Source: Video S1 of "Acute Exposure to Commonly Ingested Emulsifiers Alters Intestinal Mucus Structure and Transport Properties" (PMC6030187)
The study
The authors expose pig intestinal mucus, cell cultures and rat intestine to two food emulsifiers, carboxymethylcellulose (CMC) and polysorbate 80 (Tween), and test mucus structure and the movement of nanoparticles and bacteria.

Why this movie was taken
It is one of six movies (S1-S6) of E. coli motility. Bacteria mixed with maleate buffer (control), 1% CMC or 1% Tween were added to either buffer or pig mucus. The caption does not say which condition this is; from the file order it is probably a control (bacteria mixed with buffer), perhaps added to buffer, but this is unsure. The cells are E. coli MG1655 carrying a GFP plasmid, seen as pale spots on a dark field by wide-field fluorescence. Coloured circles and lines are tracking overlays (the paper used the ImageJ Mosaic plugin); the meaning of the colours is not given. Single panel. The methods state recordings of 20 s at 30 frames per second; no clock or scale bar is printed.

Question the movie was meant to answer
How do individual E. coli move in this medium, how fast, and along what kind of paths?

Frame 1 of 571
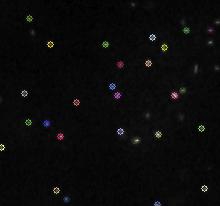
Each pale spot is a single E. coli MG1655 cell whose cytoplasm is filled with plasmid-encoded GFP; the flagella that would move it carry no label. From other work, E. coli swims by rotating several helical filaments with membrane motors powered by the proton gradient. Counter-clockwise rotation bundles the filaments and drives a fairly straight run of about a second at 10–30 µm/s. When phosphorylated CheY switches one or more motors to clockwise, the bundle loosens and the cell tumbles to a new heading. In mucus, the mucin mesh can hinder this swimming, and the study asks whether emulsifiers change that barrier. This movie, probably a buffer control, would show how the cells move without emulsifier.

At the start the bacteria are sparse and mostly single, with no large clumps, so most have room to move independently. A few faint, blurred cells probably lie above or below the focal plane, meaning cells occupy some depth and can swim out of view. One untracked cell toward the edge looks elongated, either a rod lying side-on or one smeared by movement during exposure. Tracking circles mark many cells but carry no visible paths yet, so this frame cannot separate swimmers from cells that are stuck or merely diffusing.

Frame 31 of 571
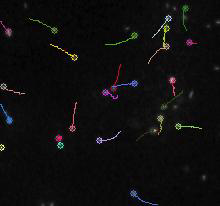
Most of the cells are motile, and over this second or so they are running. Tracked bacteria travel roughly a tenth of the field's width along smooth paths, far more directed than diffusion would give. Neighbours head in many different directions, so flow is not carrying them; flagellar bundles must be pushing each cell. With no scale bar, speeds in µm/s cannot be given. Most paths that bend clearly bend to the right (about 11 right, 2 left). Random wobble would bend paths equally either way, so a nearby wall may already be turning some cells: in other work, *E. coli* beside a solid surface swims in clockwise circles (PMC4438609).

One cell near the middle hooks sharply and then swims off on a new heading, probably a tumble followed by a run. Another, lower right, stays put for about half a second and then starts moving. A few barely move and may be stuck or non-motile. Their free-swimming neighbours suggest an open medium, fitting buffer. The untracked elongated cell swims along its long axis and is too long for one frame's smear, so it is a side-on rod.

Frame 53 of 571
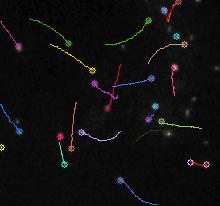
Most bacteria are prolonging the runs they were already making, with little change in speed: a typical swimmer covers about 8% of the field in this 0.7 s, as expected of motors turning bundled flagella steadily. The cell that hooked earlier now swims fairly straight along its new heading, supporting a tumble followed by a run.

More paths still curve smoothly rightward than leftward, so some cells may be feeling the hydrodynamic torque of a nearby wall, although left-bending neighbours rule out one shared turn.

Right of centre, two cells converge, overlap as one bright spot and separate roughly along their original courses, so they passed each other, probably at different depths, rather than colliding or dividing. Their tracks restart there, and the abrupt links near the upper and lower right probably join different cells, so these are not tumbles. Two cells at the left remain nearly stationary.

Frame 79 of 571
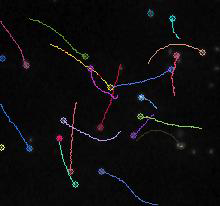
Most cells are still running, and I see no unmistakable tumble among the steadily tracked swimmers in this 0.9 s. Several have now kept going without a sharp turn for about 2.6 s, longer than the roughly one-second textbook average run. Run lengths vary widely, though, and small-angle tumbles could pass as bends.

Right and left bends nearly balance in this stretch, and the lowest swimmer has bent first one way, then the other. Changing curvature fits rotational diffusion or wobble better than steady wall-guided circling, although nearby surfaces could still influence other cells. Cell speeds differ about twofold: fast cells cover another tenth of the field, slower ones about half that, perhaps through weaker propulsion or tilt out of the focal plane.

The two cells that crossed right of centre keep moving apart, supporting a pass. At lower right, two neighbours move slowly upward side by side, confirming that the links between them are tracking swaps.

Of the two cells that stay put at the left, the one at the edge is simply at rest, but the brighter one further in circles on the spot. It has gone round about one and a half times since the start, always clockwise in the image, so it is probably anchored to a surface with its flagella still working.

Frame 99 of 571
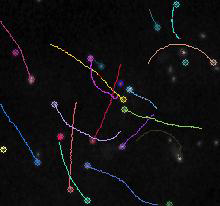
Most cells stay in long runs, and I see no clear tumble in this roughly 0.7 s: the flagellar bundles evidently keep pushing, moving typical swimmers 6–9% of the field's width. Several cells have now swung smoothly through 100° or more in the same rightward sense, including two arcing swimmers on the right and one left of centre that has turned from downward to upward. In other work, rotational diffusion turns a running *E. coli* by only about 30° in a second, so I now give more weight to wall guidance for these cells: near a surface, counter-rotating body and bundle feel opposing drags that bend the path. The lowest leftward and left-bending swimmers remain exceptions, perhaps farther from that wall.

The cell that hooked earlier keeps swimming but covers only about 5%, perhaps with weaker thrust or a tilted path. Another swimmer overlaps it, then reappears beyond on its original course, so they passed without visible deflection. The bright cell at left keeps circling in place without travelling. An anchored cell would itself place a surface within the focal depth, which fits wall guidance of its neighbours.

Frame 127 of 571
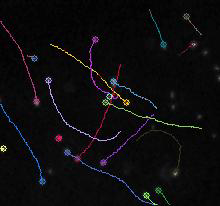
Most bacteria keep running and cover about 8–11% of the field in this 0.9 s, but one long-running cell just right of centre halts abruptly after about 0.2 s and stays put. No cell lay at that spot before it arrived, so this is a real arrest and not a label passing to a resting neighbour. A tumble usually lasts only about 0.1 s, so a pause of over 0.7 s suggests that the cell has stuck to a surface or its motors have stalled.

Smooth right turns accumulate: the long arcing swimmer left of centre now heads upward, and the lower-left and central downward swimmers bend the same way. This strengthens wall guidance, though these cells curve by different amounts. The hooked cell also bends right and covers about 8%, so lasting weak thrust no longer explains its earlier slowness.

Two swimmers low in the field pass about a body length apart without visible deflection. Several others leave across the borders, so their tracks end by departure rather than loss of motility.

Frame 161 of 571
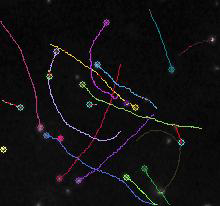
Most bacteria are still running and cover about 9–14% of the field in this 1.1 s. The arcing swimmers right and left of centre have now each turned rightward through roughly half a circle while continuing to swim. Such persistent turning further strengthens wall guidance over random reorientation for these cells, though near-straight neighbours, including the side-by-side pair low in the field, show that it does not steer every cell equally.

One lower-left swimmer reaches the cell that circles in place, skirts it and leaves about 35° to the left, against its previous slight right bend, without stalling. Contact, or the flow stirred by the rotating cell, probably turned it, although a coincidental brief tumble is possible. By contrast, the arcing swimmer left of centre and an oncoming cell pass closely and keep going.

Near the centre, the halted cell's track resumes only after another swimmer arrives. Since one cell remains at the same spot, this is a label swap rather than recovery of motility: the halted cell is still at rest after nearly 2 s.

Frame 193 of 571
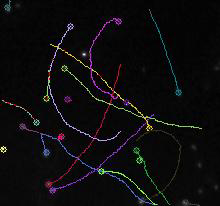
Most bacteria keep swimming, but two now lose speed, showing that thrust can change within a run. The formerly hooked cell, now near the top, almost stops for about 0.2 s, then creeps through a right turn of roughly 90°. A brief tumble or partial bundle loosening fits better than wall steering alone, though tilting out of the focal plane could contribute. The lower-left downward swimmer slows and comes to rest within about a third of a second, then stays at the same spot. Its nearest neighbour was still about 8% of the field away, so close contact did not cause the arrest; sticking to a surface or losing thrust could.

The swimmer deflected by the circling cell meets a downward swimmer, merges with it as one spot, then continues leftward while the other continues down. They passed; the sharp corners are label swaps. Its new course has lasted about a second, supporting a real deflection earlier.

The side-by-side pair separates as one bends left, against uniform wall guidance, while the arcing swimmer on the left keeps bending right. One cell loses its track yet swims on, so a lost track does not mean lost motility.

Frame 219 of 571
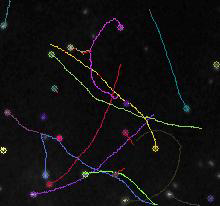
Most bacteria keep running, covering about 8–10% of the field in this 0.9 s, but the lower-left cell that came to rest stays put throughout, while its close neighbour swims on for another 9%. Buffer-wide hindrance or drift cannot explain such a local arrest, so the cell has probably stuck to a surface or lost propulsion. The stalled cell near the centre also stays fixed.

The formerly hooked cell still creeps, covering only about 3% as its heading turns from rightward to downward. Slowness this long, nearly a second, fits a loss of coordinated thrust better than a brief tumble, though a path tilted out of the focal plane remains possible.

The swimmer that entered from the left edge crosses an old path, dims and briefly loses its label, but covers about 8% at almost unchanged speed, so it swims on slightly out of focus. The long-arcing swimmer at upper left blurs but keeps moving and bending right after its track ends. The deflected leftward swimmer now also bends right, whereas the low leftward swimmer bends gently left, so turning still differs between cells.

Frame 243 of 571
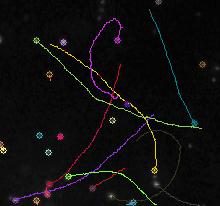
Most bacteria keep running, covering about 6–10% of the field in 0.8 s, and the formerly hooked cell regains some speed. It covers about 6%, double its previous creep, while still bending right. Its slowing was therefore at least partly reversible, perhaps through a loosened bundle re-forming or a tilted path levelling out.

The halted lower-left cell stays put, but the downward swimmer reaches it, overlaps it and emerges below at nearly the same pace. They probably passed at different depths; the new branch in the path is a label swap, and the arrest remains confined to one cell.

The arcing swimmer right of centre now heads left and slightly upward after turning through roughly 240°, strong support for steady wall torque. One leftward swimmer low in the field still bends left, so others may swim farther away. The swimmer deflected earlier leaves the field still moving.

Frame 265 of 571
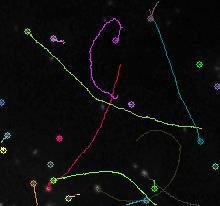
The formerly hooked cell loses its thrust again. It hardly advances in this 0.7 s, about 1% of the field, so its recent recovery was temporary. Start-stop movement fits a flagellar bundle that repeatedly loosens and re-forms, or brief adhesion to a surface. It remains visible at the same spot, so steep swimming through the focal plane is less likely, though not excluded.

The cell at rest near the centre does the reverse. After about 5 s on one spot it moves off to the right late in the interval, covering only 2–3% but already approaching normal pace, with no other swimmer touching it. Full propulsion returning so quickly fits release from a surface or a restarted bundle, and argues against a damaged motor.

Most other bacteria keep running and cover 6–12%. Low and right of centre, the long-running downward swimmer meets an oncoming bright cell, merges with it as one spot and continues down while the other continues up and left. Both hold their courses, so they passed, and the new track is a restart.

Right-bending swimmers still coexist with the left-bending one low in the field, which closes on the halted lower-left cell. That halted cell shifts by about 2% and settles again, so it is not rigidly held.

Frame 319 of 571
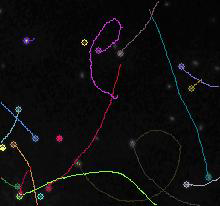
Most bacteria keep running, covering roughly 15–21% of the field in this 1.8 s, but the formerly hooked cell again starts and stops. It moves off, covers about 9% while bending right, then stands still for the last half second. Repeated arrests with the cell in view favour intermittent loss of bundle thrust or brief adhesion.

The cell that had rested near the centre for about 5 s now swims right across about 20% of the field at 10–12% per second, as fast as any neighbour. Its motors were not damaged, so release from brief adhesion or a re-formed bundle explains the recovery. At the upper right, another cell stays on its spot throughout.

The right-arcing swimmer low in the field has now turned through about 280°, its focus wavering but its motion unbroken. Three swimmers toward the left bend smoothly left, however, so a single nearby wall cannot explain all the turning; some may follow an opposite surface or simply wander.

The left-bending swimmer passes the halted lower-left cell without stalling, so a resting cell need not deflect or trap a passer-by. Two swimmers near the left edge cross closely and swim on.

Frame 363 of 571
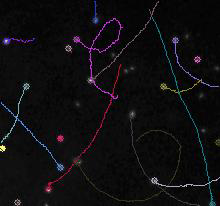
Most bacteria keep running, covering about 11–18% of the field in this 1.5 s, but the long-arcing swimmer, low in the field, now comes to rest. It moves slightly further in the first fraction of a second, then only jitters in place for over a second, far longer than a normal tumble. A cell circling close to a wall has many chances to touch it, so adhesion is a likely cause, although motor or bundle failure would look the same.

Two other cells do the opposite. The formerly hooked cell stays put for about 0.2 s, then swims about 11% while still bending right, so its propulsion is intermittent rather than lost. Another swimmer passes close by as it restarts and might have freed it, though the timing may be chance. At the upper right, the cell at rest for about 3 s swings its rod-shaped body round and starts to swim off near the end, as if one attached end had come free.

Right-bending paths again predominate, including two cells on the right turning from leftward to upward; two left-bending swimmers have left the field. The halted lower-left cell remains fixed, while its neighbours swim freely, so arrest remains a property of individual cells, not the medium.

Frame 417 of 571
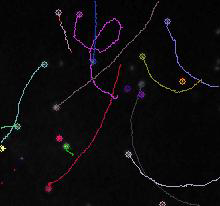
Arrests keep proving reversible. Most bacteria keep running, covering about 15–20% of the field in 1.8 s, and the long-arcing swimmer that had come to rest creeps about 9% toward the cell that has circled in place at the left since the start. This weakens my suggestion of firm adhesion; a loose tether, weak thrust or slow drift fits better. On the right, one of the cells that had turned upward stands still for roughly 0.9 s, then swims off slightly to the left at near-normal pace. The formerly hooked cell slows through a sharp right turn of about 65° and speeds up again, consistent with its bundle partly loosening and re-forming.

The lower-left cell that halted earlier rests throughout. The circling cell also keeps its place, still turning clockwise about once every 1.6 s, so a cell can be held at a surface while its flagella go on working.

A long down-left runner barely bends, whereas several neighbours still arc right, so any wall guidance remains selective. Another nearly straight swimmer passes the lower-left resting cell and leaves the field unslowed.

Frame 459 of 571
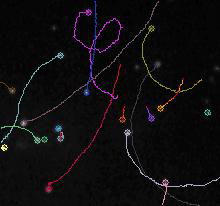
Arrest spreads to more right-bending swimmers, while most of the other cells keep running, typically covering 10–16% of the field in 1.4 s. Two cells that had been arcing right at steady speed, one at the left and one below centre, stop abruptly and stay put for roughly the last half second, longer than a normal tumble. Neither has a close neighbour, so collision is unlikely; brief adhesion to the wall that was probably bending their paths is a reasonable guess, though motor or bundle failure would look the same. The formerly hooked cell turns right, advances about 4%, then stalls again.

The creeping swimmer reaches the cell that circles in place, overlaps it as one bright spot and probably emerges above, leaving the other where it was. Its continued travel argues against the loose tether I suggested; weak thrust or drift fits better.

At the left, a dim swimmer sharpens as it nears a right-bending one, probably rising or sinking into focus.

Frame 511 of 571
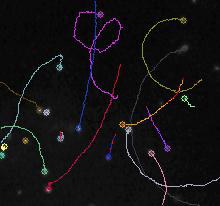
The arrests prove reversible again, although most bacteria keep running and cover about 13–19% of the field in 1.7 s. Of the two right-bending swimmers that had just stopped, the one at left restarts after about 0.8 s in all, swings right by more than 90° and creeps down about 5%. Restarting slowly on a new heading fits a bundle re-forming after a prolonged loosening, or release from brief adhesion.

The other, below centre, barely shifts, even when a fast swimmer skims past. The formerly hooked cell, meanwhile, restarts after a stall of about 1.2 s with no cell nearby, which weakens my idea that a passing neighbour had freed it.

The creeping cell that had overlapped the circling one carries on up and left by about 9%, while the circling cell keeps its place and its turning, so weak thrust now fits better than drift.

Wall guidance stays selective: the upper-right swimmer has turned right through roughly 210°, while one low in the field bends left.

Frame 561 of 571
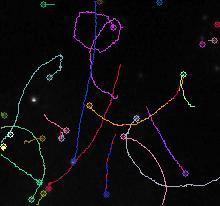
Arrests keep releasing, while most bacteria keep running and typically cover about 14–17% of the field in 1.7 s. The right-bending cell below centre, still since about frame 445, moves off after roughly 3 s and covers about 6% up and right in the last 0.7 s, close to the curve it was following when it stopped. It is at its former full pace, about 10% of the field per second, from the moment it leaves. Such a long pause with full thrust and little lasting reorientation fits release from brief adhesion better than an ordinary tumble, though a motor stall remains possible. Its nearest neighbour does not touch it first.

The cell at left pauses again, for over a second, then swims down and left at normal pace, so its last restart was only temporary. The formerly hooked cell bends right through about 8% and nearly completes a second right-handed loop before stalling once more. A dim lower-left cell gradually speeds up.

The upper-right swimmer has now turned right through roughly 270°, yet low swimmers still bend left or run straight. At left, a creeping cell and an oncoming swimmer overlap and continue apart.

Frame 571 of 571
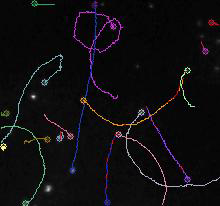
The two recently released cells keep full propulsion while most bacteria keep running, typically covering 3–4% of the field in 0.33 s. The right-bending cell below centre advances about 3.5% up and right, and the cell at left that paused twice swims down and left by about 3%. Sustained normal pace argues against lasting motor damage and fits release from brief adhesion or a re-formed bundle. The dim lower-left cell also keeps its increased speed.

The formerly hooked cell remains stalled, shifting less than 1%. At lower left, a runner and probably a second swimmer from below converge on the cell that has rested there for about 13 s, and they merge into one bright spot whose tracks end. The movie stops too soon to show whether the newcomers pass, as earlier swimmers did, or stay.

I see no clear tumble. Over about 19 s, the movie shows long, often curved runs in many directions, with arrests confined to individual cells. That fits a medium that hinders swimming little, such as buffer, with selective wall guidance.

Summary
Each spot is one GFP-filled *E. coli* cell. From other work, proton-driven motors rotate its flagella, which bundle to push it forward. In the first second, neighbours ran in many directions, so the cells moved themselves rather than being carried by flow. One cell hooked sharply, probably a tumble. By 3.3 s most paths were long and smooth, with right-hand bends commoner than left. One swimmer turned right through about 280° by 10.6 s, which suggests torque from a nearby wall, while others ran straight or bent left. Swimmers that overlapped generally continued on course, probably at different depths; one was turned about 35° beside a cell that circled in place.

From about 3.5 s single cells stopped. One near the centre rested for 5 s, then swam off at full pace; others rested for about 1–3 s and did the same. The hooked cell started and stopped until the end. One at lower left halted near 6 s and, apart from one small shift, rested there until 19 s. Neighbours kept running, so arrest belonged to individual cells, probably through brief adhesion or lost bundle thrust. One cell at left never travelled but turned clockwise on the spot about once every 1.6 s throughout, as expected of an anchored cell with working flagella.

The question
Partly answered. Individual cells swim actively along smooth, persistent paths, straight or gently curved, and often for several seconds without a clear turn (frames 1–99 and 99–243). Typical swimmers cover about 9–12% of the field width per second, with roughly twofold differences between cells. A minority pause, creep or stay still (frames 99–571). Speeds in µm/s cannot be given without a scale bar, and label swaps, broken tracks and movement in depth blur individual histories.

Counting moving and resting cells together, the median displacement in one second is about 9% of the field here and in Video S5, about 2% in S6, and below 1% in S2–S4, where most labelled cells hardly move (assuming equal magnification). This medium therefore hinders swimming little, which fits buffer but does not prove it. Smooth paths alone would not: dilute CMC also makes *E. coli* paths smoother, with fewer tumbles (PMC4938119). Since the captions do not name the conditions, no difference can be assigned to emulsifier or mucus.

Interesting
First, right-hand bending predominates: 32 longer track segments turn right by more than 20° overall, 9 turn left. *E. coli* beside a solid wall swims clockwise (PMC4438609), and cells near opposite walls should curve in opposite senses in the image, so more may swim near one wall. The anchored, turning cell suggests that a surface lies within the focal depth. I am confident of the bias, moderately of its cause. Recording at several heights in a chamber of known depth, with image orientation checked, would test it.

Second, single cells stop for half a second to about 5 s and restart, some near their old course, others on a new heading, several at full pace at once. This could be brief adhesion, motor stalling or a loosened bundle. Rapid full recovery favours release from a surface, but does not prove it. Labelled flagella, with and without a surface-blocking coating, would separate these.

Third, sharp tumbles are rare. At most 7 turns above 60° occur in about 270 swimmer-seconds, some of them label swaps; the same count gives 61 in about 330 in Video S5, at similar speed, though swaps may inflate it too. Walls suppress tumbles, yet about one every 2 s has been measured near a still surface (PMC5082759), so wall proximity alone may not explain so few. The turning cell never reversed in 18 s, which fits motors that seldom switch, but it is one cell. Confidence is moderate in the rarity and low in the cause, because small-angle tumbles look like bends. Tracking away from walls, alongside a smooth-swimming *cheY* mutant, would test this.

